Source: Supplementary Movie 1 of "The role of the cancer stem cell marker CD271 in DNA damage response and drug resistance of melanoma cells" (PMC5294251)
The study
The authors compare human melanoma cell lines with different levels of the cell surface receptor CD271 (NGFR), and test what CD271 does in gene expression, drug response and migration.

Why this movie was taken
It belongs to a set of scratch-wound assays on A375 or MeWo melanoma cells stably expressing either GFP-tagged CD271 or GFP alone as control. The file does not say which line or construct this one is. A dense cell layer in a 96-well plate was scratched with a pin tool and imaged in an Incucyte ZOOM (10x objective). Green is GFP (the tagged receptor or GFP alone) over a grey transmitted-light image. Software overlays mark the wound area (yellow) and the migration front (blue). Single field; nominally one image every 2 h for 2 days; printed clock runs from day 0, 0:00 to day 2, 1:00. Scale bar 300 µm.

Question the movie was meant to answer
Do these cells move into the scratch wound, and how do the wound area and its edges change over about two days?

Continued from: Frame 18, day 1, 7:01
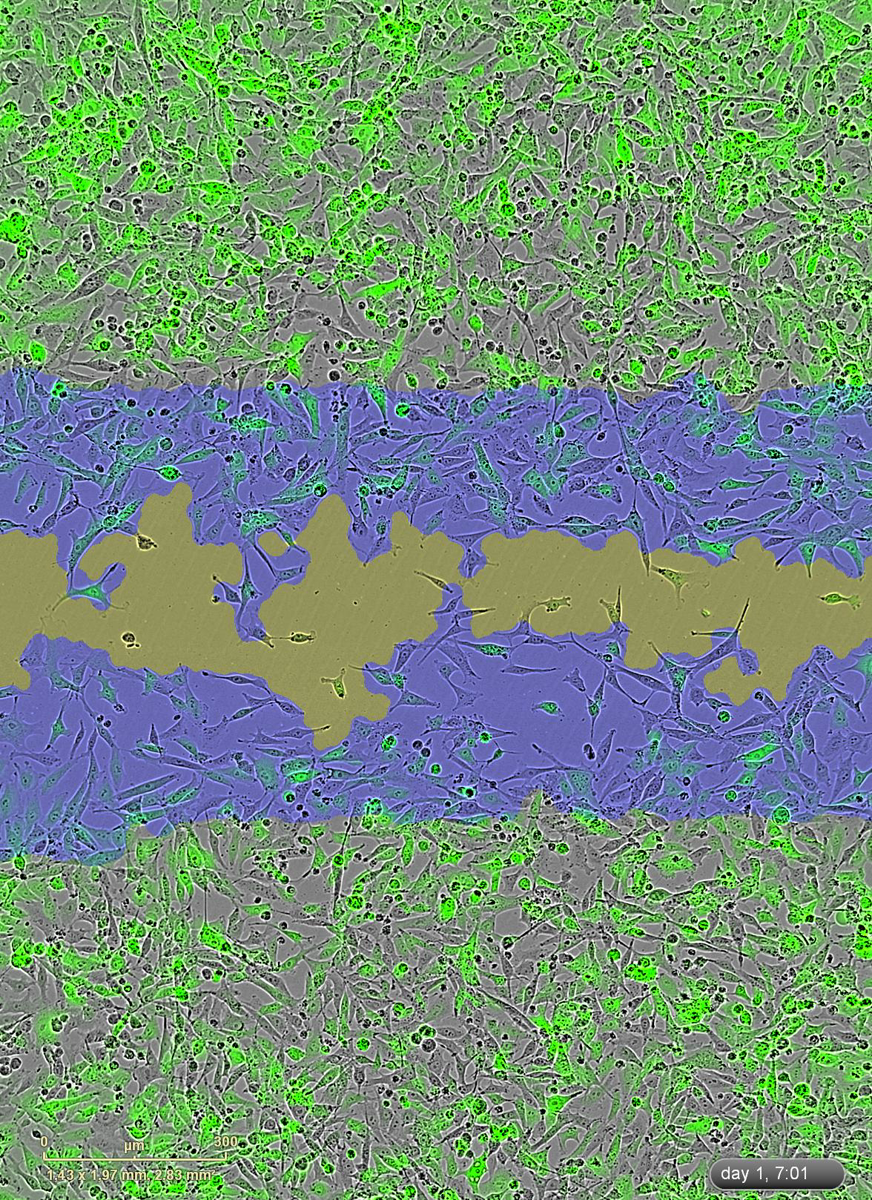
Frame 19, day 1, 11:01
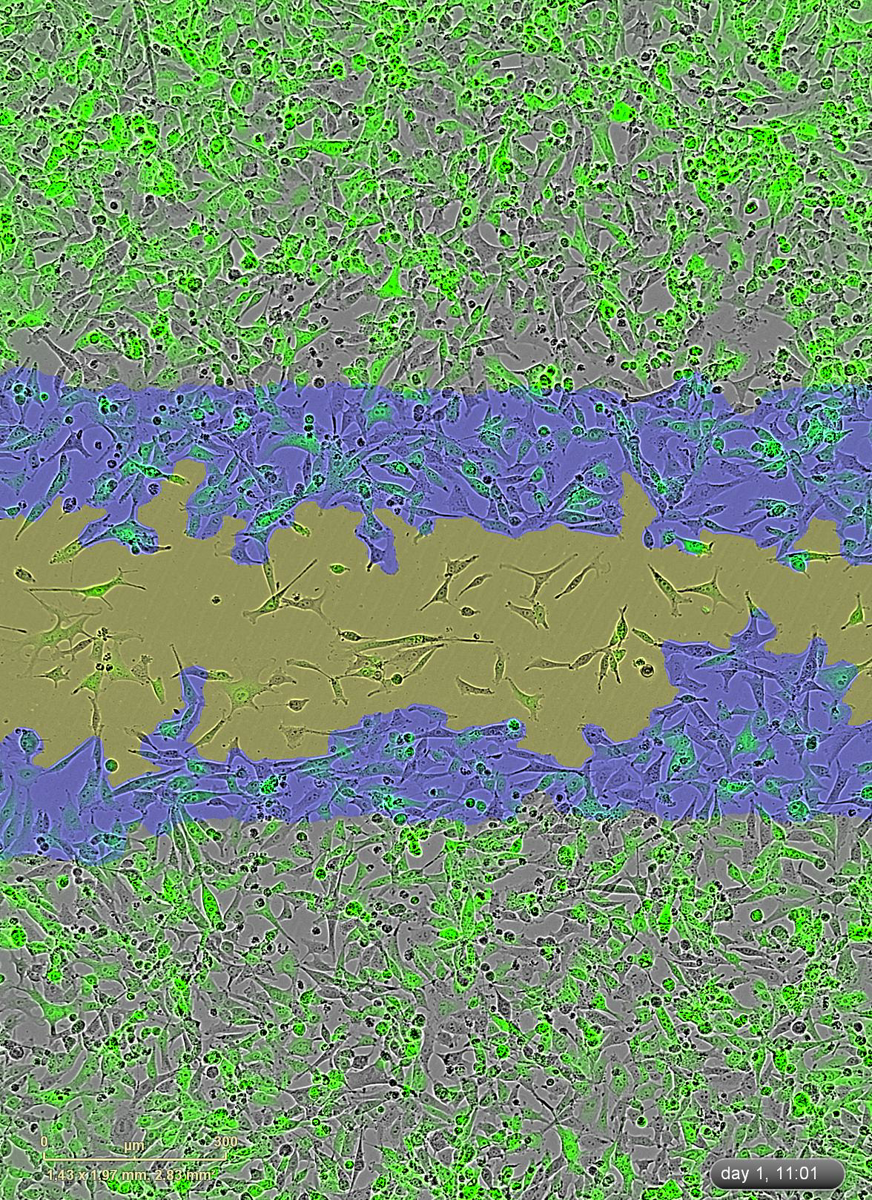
The melanoma cells go on colonising the wound by dispersal rather than closing it with a continuous front. The outlined gap still averages about 300 µm, much as at 9:01 and wider than at 7:01, yet about forty or more separate cells now lie within it. Most are spindle-shaped or branched, with several lying along the wound, so migration is only weakly directed across it. The chain that almost crossed mid-wound at 7:01 has not re-formed.

The two sides consolidate unevenly. On the right, the lower cells fill the bay seen at 7:01 and push outward, narrowing the gap there to roughly 150–200 µm. The upper front hardly advances overall, but its band looks denser and most of its bays are filled, while a cleft persists toward the right. Filling from behind, perhaps aided by division, is probably responsible.

Within the gap, one GFP-positive cell on the left is broadly flattened, suggesting firm adhesion. A nearby cluster of small round bodies is more consistent with death than division.

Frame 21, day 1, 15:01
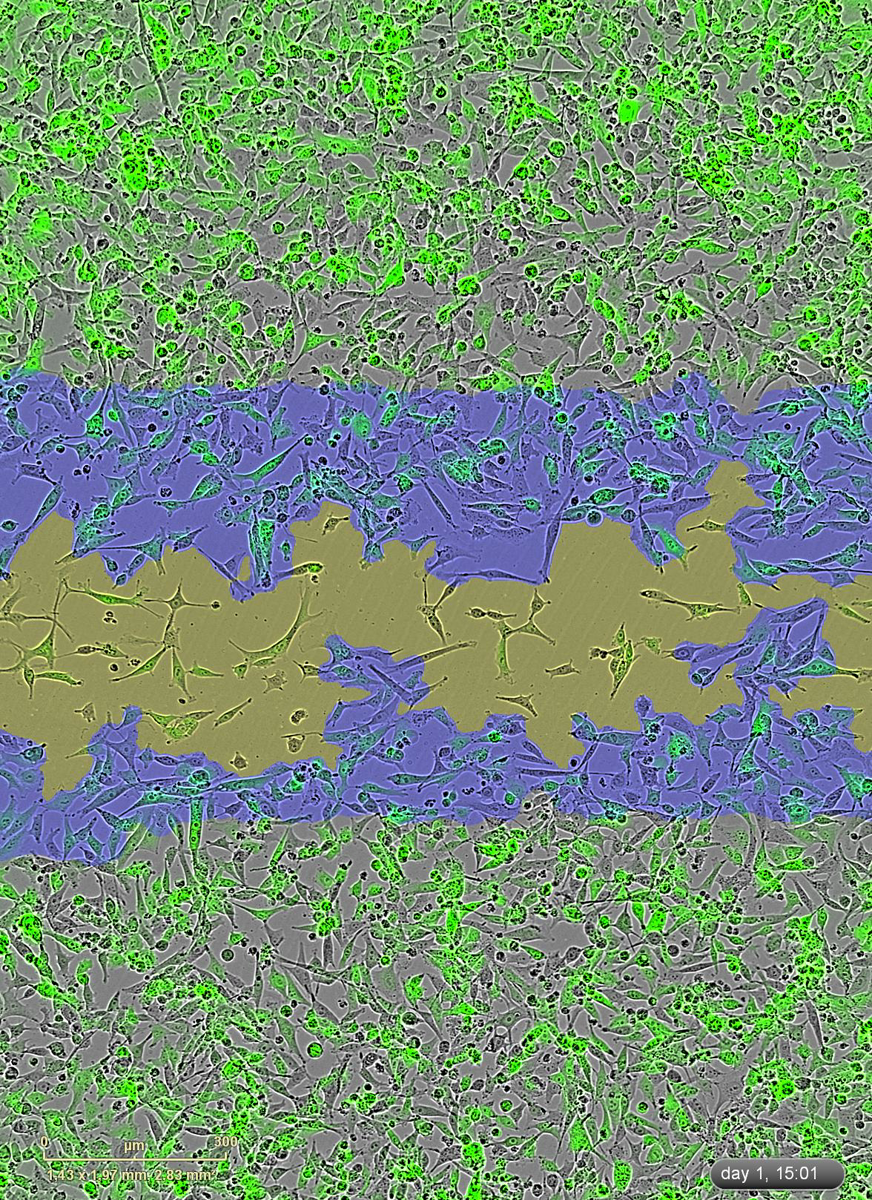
The melanoma cells resume net closure, and the outlined gap falls from about 300 to roughly 260 µm on average, but they reach this through shifting contacts rather than steady front movement. Nearly all the gain is on the upper side, about 30 µm, while the lower front stays level overall. At 13:01 the far-left upper front first loses contiguity, then rejoins by 15:01. Mid-wound, the spindle cells that lay free at 11:01 first count as a patch attached to the lower front and then persist as a narrower projection, so scouts are again being linked to the margin. On the right, cells from both sides come within about 20–40 µm of each other.

Part of the gain is overstated: near mid-wound, the upper outline encloses much bare substrate framed by a few long cells. Open patches also appear in the upper band, especially on the left, so the filling suggested at 11:01 was not lasting. A GFP-positive spindle cluster stays nearly in place toward the right, showing that some scouts linger while neighbours rearrange. Migration probably dominates here, since no division can be followed clearly.

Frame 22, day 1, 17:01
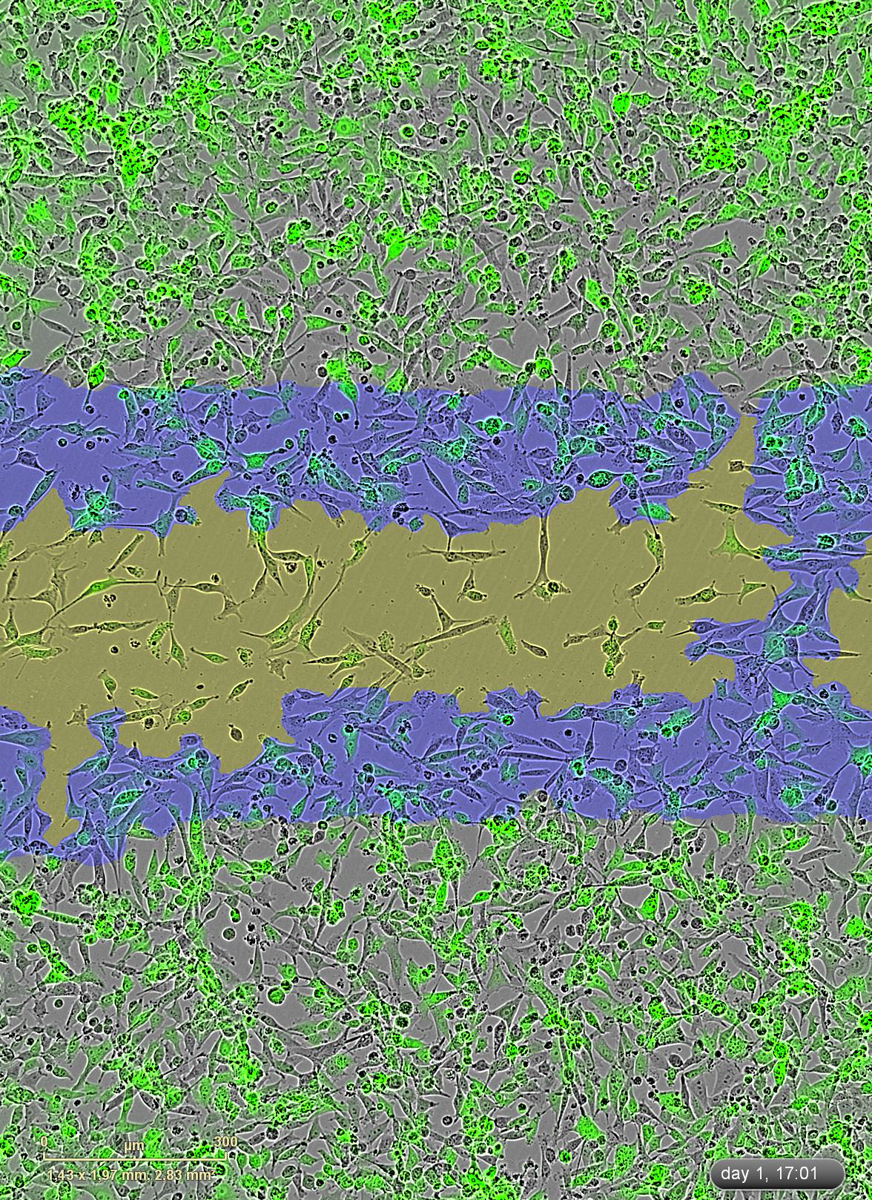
The melanoma cells join across the wound on the right but loosen elsewhere, so the outlined gap widens from roughly 260 to about 295 µm. On the right, cells from the two fronts close the last 20–40 µm and now form a true connection, broader than the slender chain that stopped just short at 7:01, though a small open pocket remains beside it. Weak cohesion makes its persistence uncertain.

Elsewhere, the widening is probably mostly lost contiguity again. The lower front's mid-wound projection is no longer attached, yet several spindle cells remain in that region and the number of free cells rises. The upper outline also drops the bare substrate it had enclosed, confirming that the earlier gain was overstated; a long cell still hangs from the margin there. Real rearrangement contributes too: the cleft in the upper right band deepens and another opens through the lower left band, while part of an upper bay fills. Clear directional closure is therefore limited to the right, and the GFP-positive cluster nearby still lingers.

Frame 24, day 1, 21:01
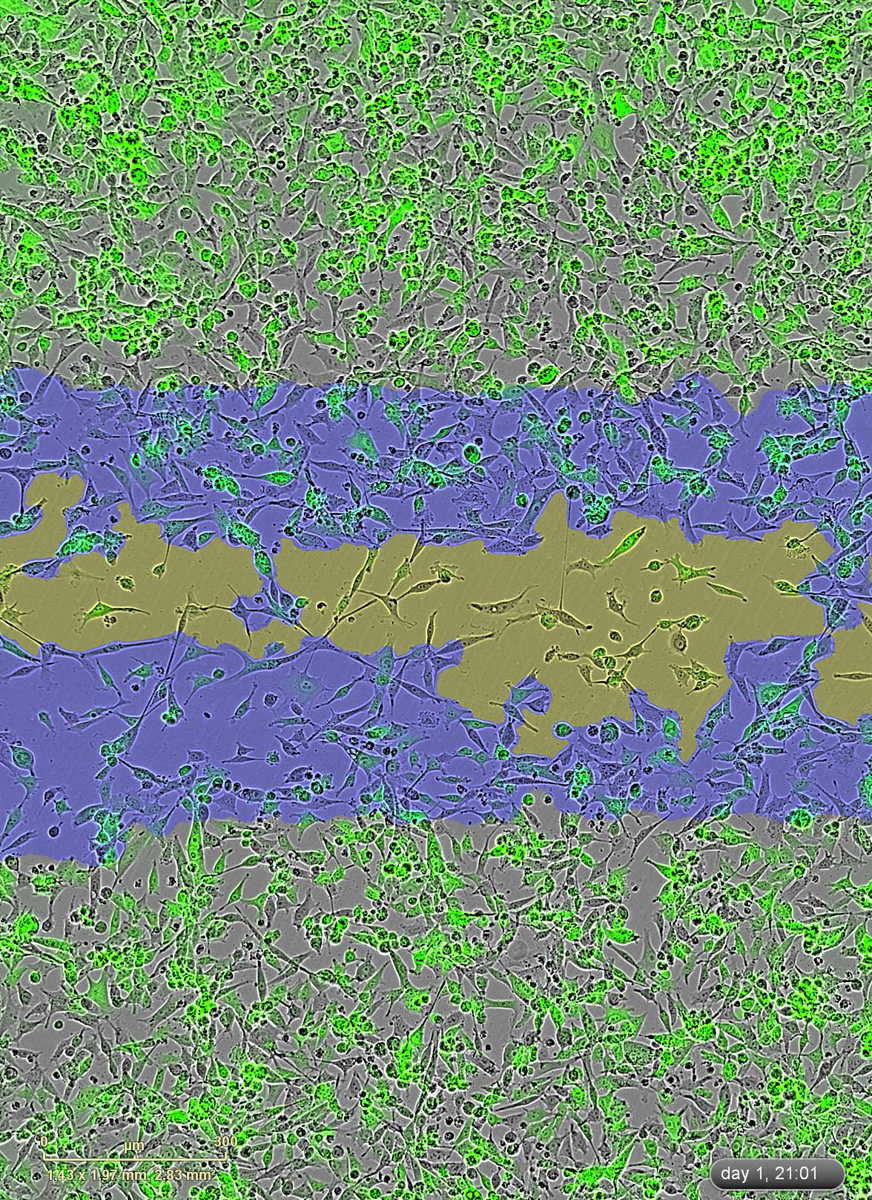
The melanoma cells narrow the outlined gap from about 295 to roughly 205 µm, but mainly by relinking scattered cells already in the wound. The lower front changes little until 19:01. By 21:01 its left half lies roughly 150–200 µm farther out, much too fast for cells that earlier advanced about 10 µm/h, while the share of the wound covered by cells hardly changes. The space gained holds well-separated spindle and branched cells with much bare substrate between them, so closure is now overstated.

Filling is clearer in the upper right, where cells close the deep cleft by 19:01 and it stays closed. Nearer mid-wound, a GFP-positive chain extends from the upper front almost to the lower one, while the lower front right of centre loses contiguity and its gap stays near 300 µm. The right-hand bridge survives but is thinner, consistent with weak cohesion. Rounded GFP-positive cells look more numerous in the upper layer; crowding, division or death could explain this. The lingering GFP-positive cluster still holds its place.

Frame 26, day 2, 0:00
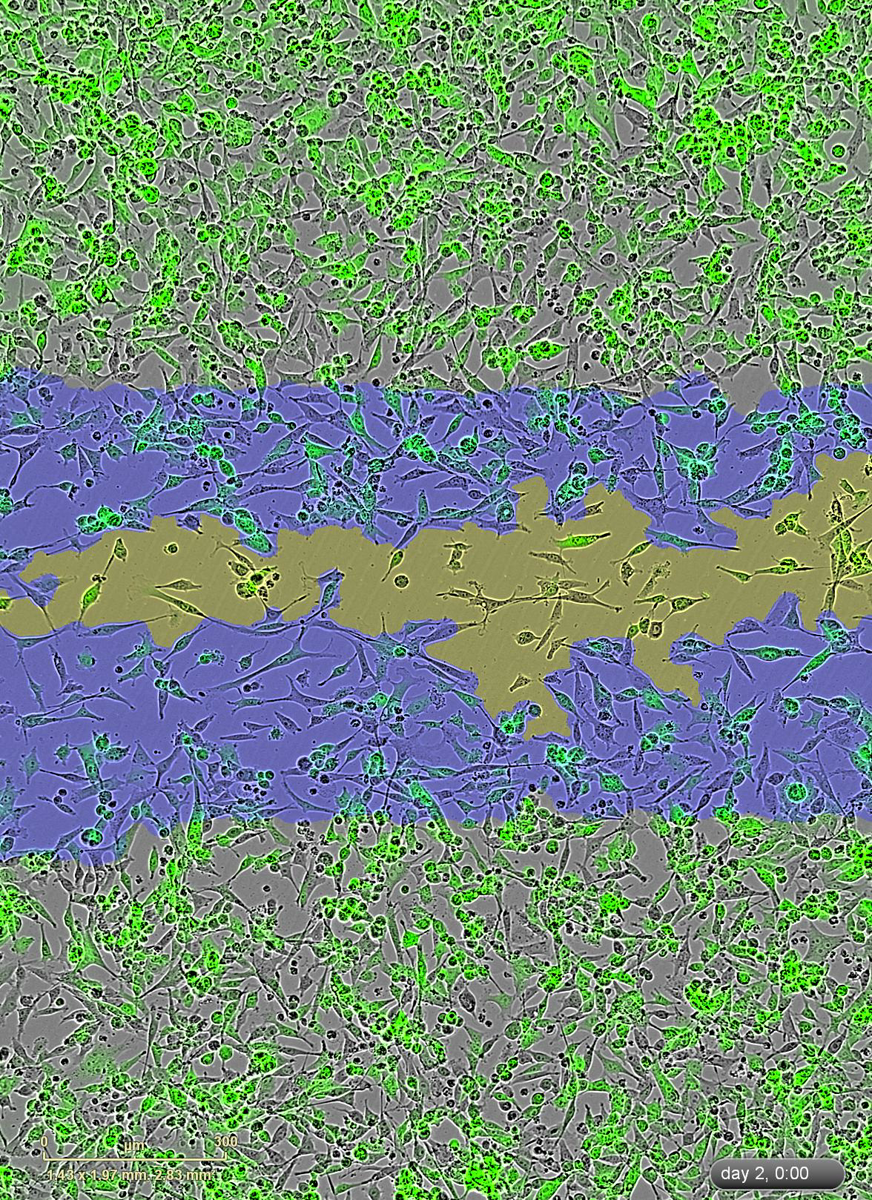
The melanoma cells make little net progress, because contacts form in one place and break in another: the outlined gap falls from about 205 to 155 µm by 23:01, then widens again to about 180 µm. By 23:01 the lower front right of centre picks up scattered cells and fills much of its bay, leaving two narrower inlets. An hour later the right-hand bridge loses contiguity. Many spindle cells still span that site, so they have probably spread apart rather than withdrawn, as weak cohesion would allow.

The GFP-positive chain toward mid-wound on the left breaks as well. Cells there gather into an isolated clump by 23:01 and look rounded by 0:00; division, death or poor attachment could explain this. The once-lingering GFP-positive cluster is no longer recognisable, probably dispersed or absorbed into the lower front.

One large, round GFP-positive cell in the lower right band, about 30 µm across, stays round for all 3 h and was already rounded at 15:01. Some 9 h of rounding is too long for a normal mitosis and suggests mitotic arrest or failure, or poor attachment. The lower left band remains sparse, so occupation still outpaces filling.

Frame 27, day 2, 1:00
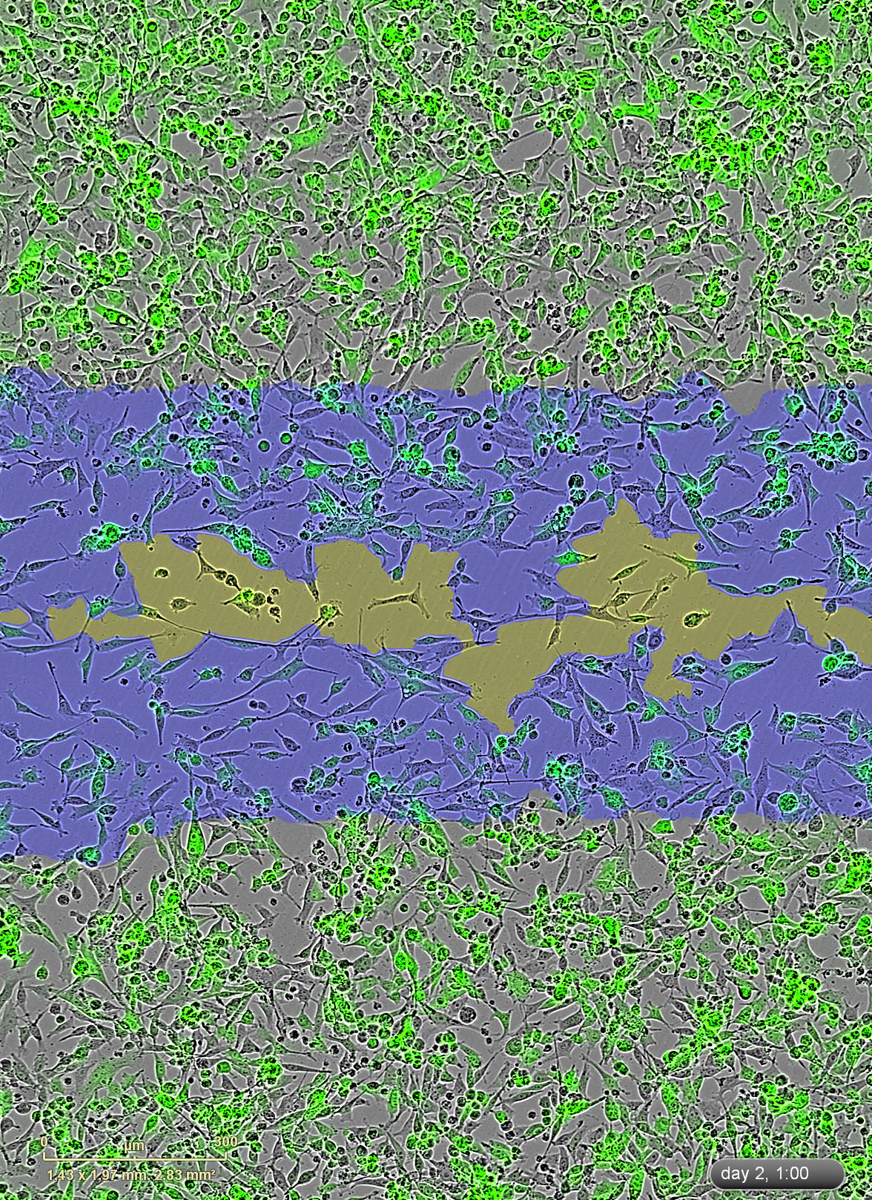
The melanoma cells end the movie with the wound occupied but not sealed. The outlined gap falls from about 180 to roughly 115 µm in one hour, far faster than their early advance of about 10 µm/h, while the share of the wound covered by cells does not rise, so relinking of cells already inside explains most of it. On the right, spindle cells at the site of the lost bridge rejoin the upper front, supporting the view that they had spread apart, not withdrawn. Near mid-wound, the upper outline takes in scattered cells and much bare substrate, nearly reaching the lower front; a strongly GFP-positive spindle cell hardly moves as it passes from gap to margin.

The rounded clump on the left persists but looks looser, and the large round cell in the lower right band is still round after about 10 h, favouring arrest or poor attachment over normal mitosis.

Over two days, the population disperses into the original 700–750 µm wound with weak cohesion and incomplete filling. Any CD271 effect would need the matched control.

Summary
Melanoma cells respond to free space by protruding, gripping the substrate and pulling forward, mostly as individuals in loose, changing contact. The scratch leaves a cell-free gap of about 720 µm at day 0, 0:00. Both fronts move from the first hour and average roughly 10–13 µm/h, narrowing the gap to about 530 µm by 7:01, 360 µm by 15:01 and 300 µm by 19:01, with scouts ahead of ragged margins. Closure then slows, to about 180 µm by day 1, 7:01. At 9:01 the outlined gap has widened to about 300 µm as many leading cells lose contact with the margin; it narrows by 15:01, widens again by 17:01 and ends near 115 µm at day 2, 1:00. Cell cover tells a steadier story: cells and their halos cover nearly 60% of the original wound by 19:01, about two-thirds by day 1, 3:02, and little more than 70% at the end. A chain almost crosses at 7:01 and a true bridge forms at 17:01 but does not last. Migration supplies the early advance; division probably contributes, with one likely mitosis among the scouts completed by day 1, 1:00. Filling behind the pioneers remains incomplete.

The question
Yes, the cells move into the wound, and the movie shows this clearly: the empty gap at day 0, 0:00 has broad colonised bands on both sides by 19:01. Edge behaviour is also clear, from nearly straight margins to ragged fronts whose projections join and break (day 1, 7:01 and 17:01; day 2, 1:00). Wound area is answered only partly. It falls by roughly five-sixths overall, but after about 24 h the outline depends on which scattered cells are linked, so it understates occupation at 17:01 and overstates closure at 1:00. The movie cannot separate migration from division, or by itself reveal a CD271 effect. Supplementary Movie 2 shows cells of similar shape with sparser GFP that narrow a similar wound to about 60 µm by 17:01 and seal it by about 19:01, so the population here is slow by comparison. In related work CD271 overexpression strongly speeds migration of A375 cells over GFP controls (PMC5574914), so this could be the A375 GFP control and Movie 2 the receptor line; that pairing is a guess from shape and speed, from one field each.

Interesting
First, the layer outside the wound deteriorates: by day 2, 1:00 it has more rounded, clustered cells and, mainly below the wound, more bare patches than at 19:01, with rounding rising through most of day 1. Crowding, nutrient depletion, death or weakened adhesion could explain this, and might also limit filling. In Supplementary Movie 2 the layer also ends crowded with round cells after its wound has closed, so rounding alone need not prevent closure. I am sure of the change, not the cause. Caspase and viability dyes, with medium replacement, would test it.

Second, cells in the wound look more slender, with longer processes, at day 1, 17:01 and day 2, 1:00 than at 19:01. This could reflect low density or a shift from lamellar to mesenchymal movement. Confidence is moderate. Measuring single-cell shape against local density, with Rac or ROCK inhibitors, would help.

Third, many scouts lie along the wound and contacts across it break, suggesting weak guidance and perhaps contact repulsion. Confidence is moderate for weak guidance, low for repulsion. Nuclear tracking at 5–10 min intervals, with collision analysis and N-cadherin perturbation, would test both.

